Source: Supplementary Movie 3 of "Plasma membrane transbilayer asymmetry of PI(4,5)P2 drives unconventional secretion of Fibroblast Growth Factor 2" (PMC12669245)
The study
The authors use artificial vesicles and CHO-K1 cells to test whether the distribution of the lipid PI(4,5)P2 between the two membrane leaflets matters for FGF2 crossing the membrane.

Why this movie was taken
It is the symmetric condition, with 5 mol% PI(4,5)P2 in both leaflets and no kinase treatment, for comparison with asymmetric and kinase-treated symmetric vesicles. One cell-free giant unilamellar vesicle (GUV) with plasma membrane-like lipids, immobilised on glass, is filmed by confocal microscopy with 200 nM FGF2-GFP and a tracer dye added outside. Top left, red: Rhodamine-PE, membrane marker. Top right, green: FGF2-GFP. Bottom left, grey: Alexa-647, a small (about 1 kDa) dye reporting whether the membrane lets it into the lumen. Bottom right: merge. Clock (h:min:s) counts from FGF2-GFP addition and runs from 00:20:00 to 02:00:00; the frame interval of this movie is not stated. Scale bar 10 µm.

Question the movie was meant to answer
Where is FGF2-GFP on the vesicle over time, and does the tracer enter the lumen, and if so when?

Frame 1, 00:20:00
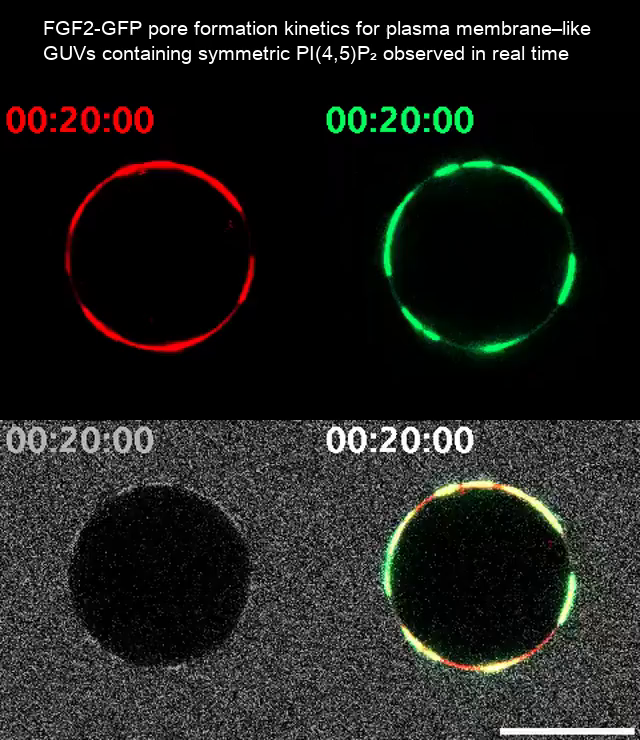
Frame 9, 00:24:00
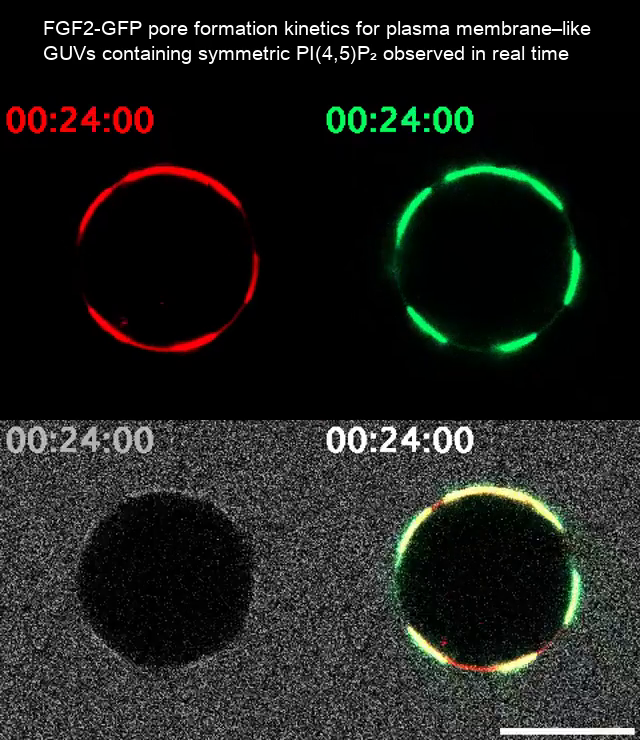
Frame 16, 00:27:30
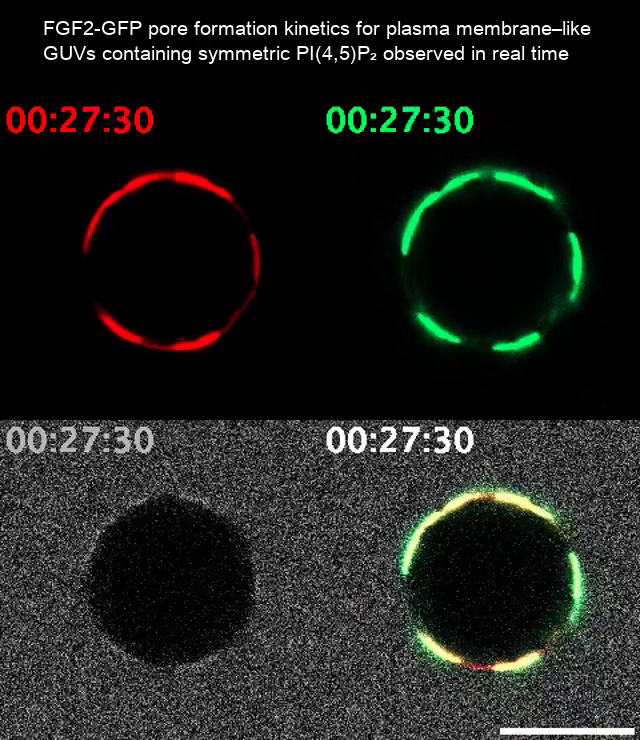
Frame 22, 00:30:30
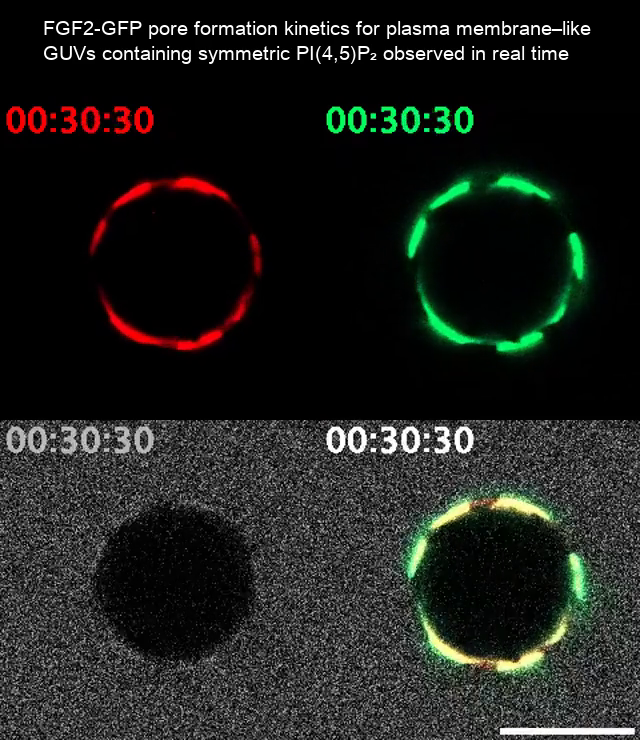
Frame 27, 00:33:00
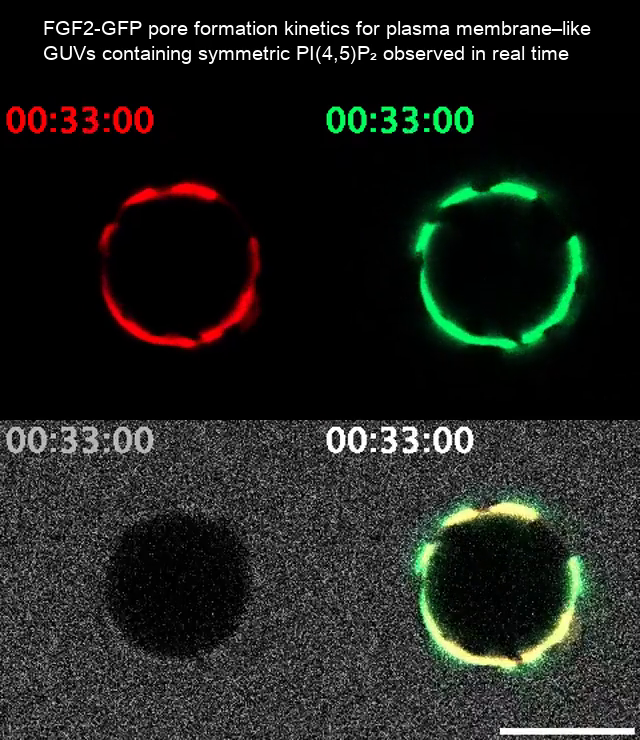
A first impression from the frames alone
FGF2 domains form a fixed mosaic that neither coarsens nor drifts for 100 minutes, even while the membrane leaks. Frames show about seven micrometre-sized FGF2-GFP patches. The same layout returns almost patch for patch when the focal plane returns to the same level: 20/35/70/85 min, 46/81 min and 62/120 min. Apparent joins and splits replay in the same order with each focus drift. Established knowledge: fluid domains on a free vesicle normally diffuse, collide and merge within seconds to minutes. Inference: the domains are solid-like, crosslinked by FGF2 oligomers, or held by a percolated or glass-attached scaffold. FGF2 may thus arrest the membrane in a gel-like mosaic, and this could limit the oligomer rearrangements needed for pores. The background does not mention such patterning.

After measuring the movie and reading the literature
FGF2 patches stay put while the vesicle leaks
On one artificial vesicle coated with the growth factor FGF2, micrometre-sized protein patches were found at the same places, to within about 0.2 micrometres on average, in views taken 17 to 66 minutes apart, including after the membrane began to leak, although patches in an ordinary fluid membrane would be expected to wander and merge.

The decisive tests are missing: no FRAP, no 3D stacks, no long FGF2-free film and no oligomerisation-defective FGF2. What can be tested is whether the patches stay put, and on this vesicle they do.

In a fluid membrane, domains wander and merge; bare phase-separated GUVs reach two domains within about 10 min. Here the focal plane drifts and is reset several times, so patches seem to join and split. I unwrapped each rim and compared segments. In 10 of 10 pairs at matched latitude, 17-66 min apart, edges return within 0.05-0.16 um rms, with r=0.987-0.997 against at most about 0.5 for rotated profiles. Pairs were chosen by similarity, but their radii agree within 1 px, and the apparent joins replay in order. Moving one patch by 10 degrees would lower r to 0.92. Four other pairs are looser (0.19-0.31 um, some edges unmatched), and segment 3 matches poorly away from the equator; I attribute this to different planes, which is inference. Reused frames are excluded by tracer noise. Three of three pairs across the leak keep the pattern while the lumen fills to 58 grey against about 75 outside.

Of two other FGF2 vesicles, the kinase-treated symmetric one has largely fixed patches that widen (coverage 0.33 to 0.47); the asymmetric one cannot be judged. Both FGF2-free vesicles have uniform rims, for 15 min only.

My preferred reading is that FGF2 oligomers and PI(4,5)P2 build or stabilise a laterally rigid layer (about 50%). Cause, rigidity and connection are untested. Two facts weigh against it: Fig. 3B shows uniform FGF2-GFP after 1 h on the same lipid mix, and the authors say patches sometimes vanish after pore formation. A lipid gel labelled by FGF2, repelling fluid domains, glass anchoring through biotin-PE and light damage remain. The idea that the mosaic limits pores is unsupported: the asymmetric vesicle also has patches yet leaked at about 40 min, and the authors saw no effect of patches on pores.

The paper mentions the patches as occasional phase separation and shows them in Fig. 4, but I found nothing on their mobility. Earlier work found FGF2 mobile on GUVs, and largely immobile after insertion on glass-supported bilayers. The nearest case that I opened is actin stopping domain merging on GUVs. What is left as new is fixed FGF2 patches that outlast the onset of leakage, in detail on one vesicle.

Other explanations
1. A lipid gel or ordered phase of the cholesterol/sphingomyelin mixture, merely labelled by FGF2. For: recipe formed at 55 C then cooled; patches vary between vesicles, as lipid mixtures do. Against: uniform rims in Movies 1 and 2 (15 min only); Rhodamine-PE is enriched in the patches. About 20%.
2. Fluid domains kept apart by repulsion (trapped coarsening). For: explains missing merging and possible later disappearance. Against: such domains should still diffuse. About 12%.
3. Anchoring to glass by 1% biotinyl-PE and NeutrAvidin. Holds the vesicle against rolling, but the matched planes lie within 0.3-2.5 um of the equator, so patches there would be fixed only through a connected rigid layer. About 10%.
4. Light damage crosslinking protein or lipid. Red fades, mean 47 to 24; not testable here. About 5%.
5. Imaging artefact: reused frames excluded by tracer noise; polarisation does not give sharp green edges; saturation hides only the interiors. About 3%.
The further claim that the mosaic limits pore formation is not supported: the asymmetric vesicle has patches and leaked at about 40 min, and the authors say patch variation did not affect pores.

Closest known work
Nearest: PMC12499385 (opened, passages): branched actin on phase-separated GUVs stops domain merging; bare GUVs reach two domains in 10 min. Same effect, different scaffold. What is left as new: fixed patches with FGF2, persisting through leak.
PMC12669245 (source, opened): same vesicles, reports patches as phase separation but not immobility; says they sometimes vanish after pores.
PMC5601999 (opened, passages): FGF2 on supported bilayers 98% mobile (0.4 um2/s) after 10 min; the population left after a high-salt wash largely immobile, attributed to glass contact; 2.5-2.8 um2/s on GUVs. Same protein, no micrometre patches in what I read.
PMC10267887 (opened, passages): FGF2 oligomers on PM-like GUVs by FCS, warns of non-functional aggregates; no patch tracking in what I read.
PMC9010882 (opened, passages): ordered-nanodomain hypothesis only.
PMC5180241 and PMC10214452: search abstracts only (Gag PI(4,5)P2/cholesterol nanoclusters; DNA line-actants that control domain merging).

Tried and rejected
Reused frames: rejected (tracer noise). Real merging and splitting within segments: better explained by focus drift, since the order replays at matched radii. Vesicle rotation: best rotation 0 degrees in the well-matched pairs. Bleaching as a natural FRAP test: red in gaps falls faster than in patches (5.6 to 1.0 vs 57.8 to 41.6 in Movie 3; 32.7 to 2.5 vs 94.6 to 85.2 in Movie 5), but display offset, GFP bleed-through and Rhodamine-PE redistribution cannot be separated. Movie 4 as proof of early fluid patches, or as a repeat: neither, as refocus and rolling are not excluded.

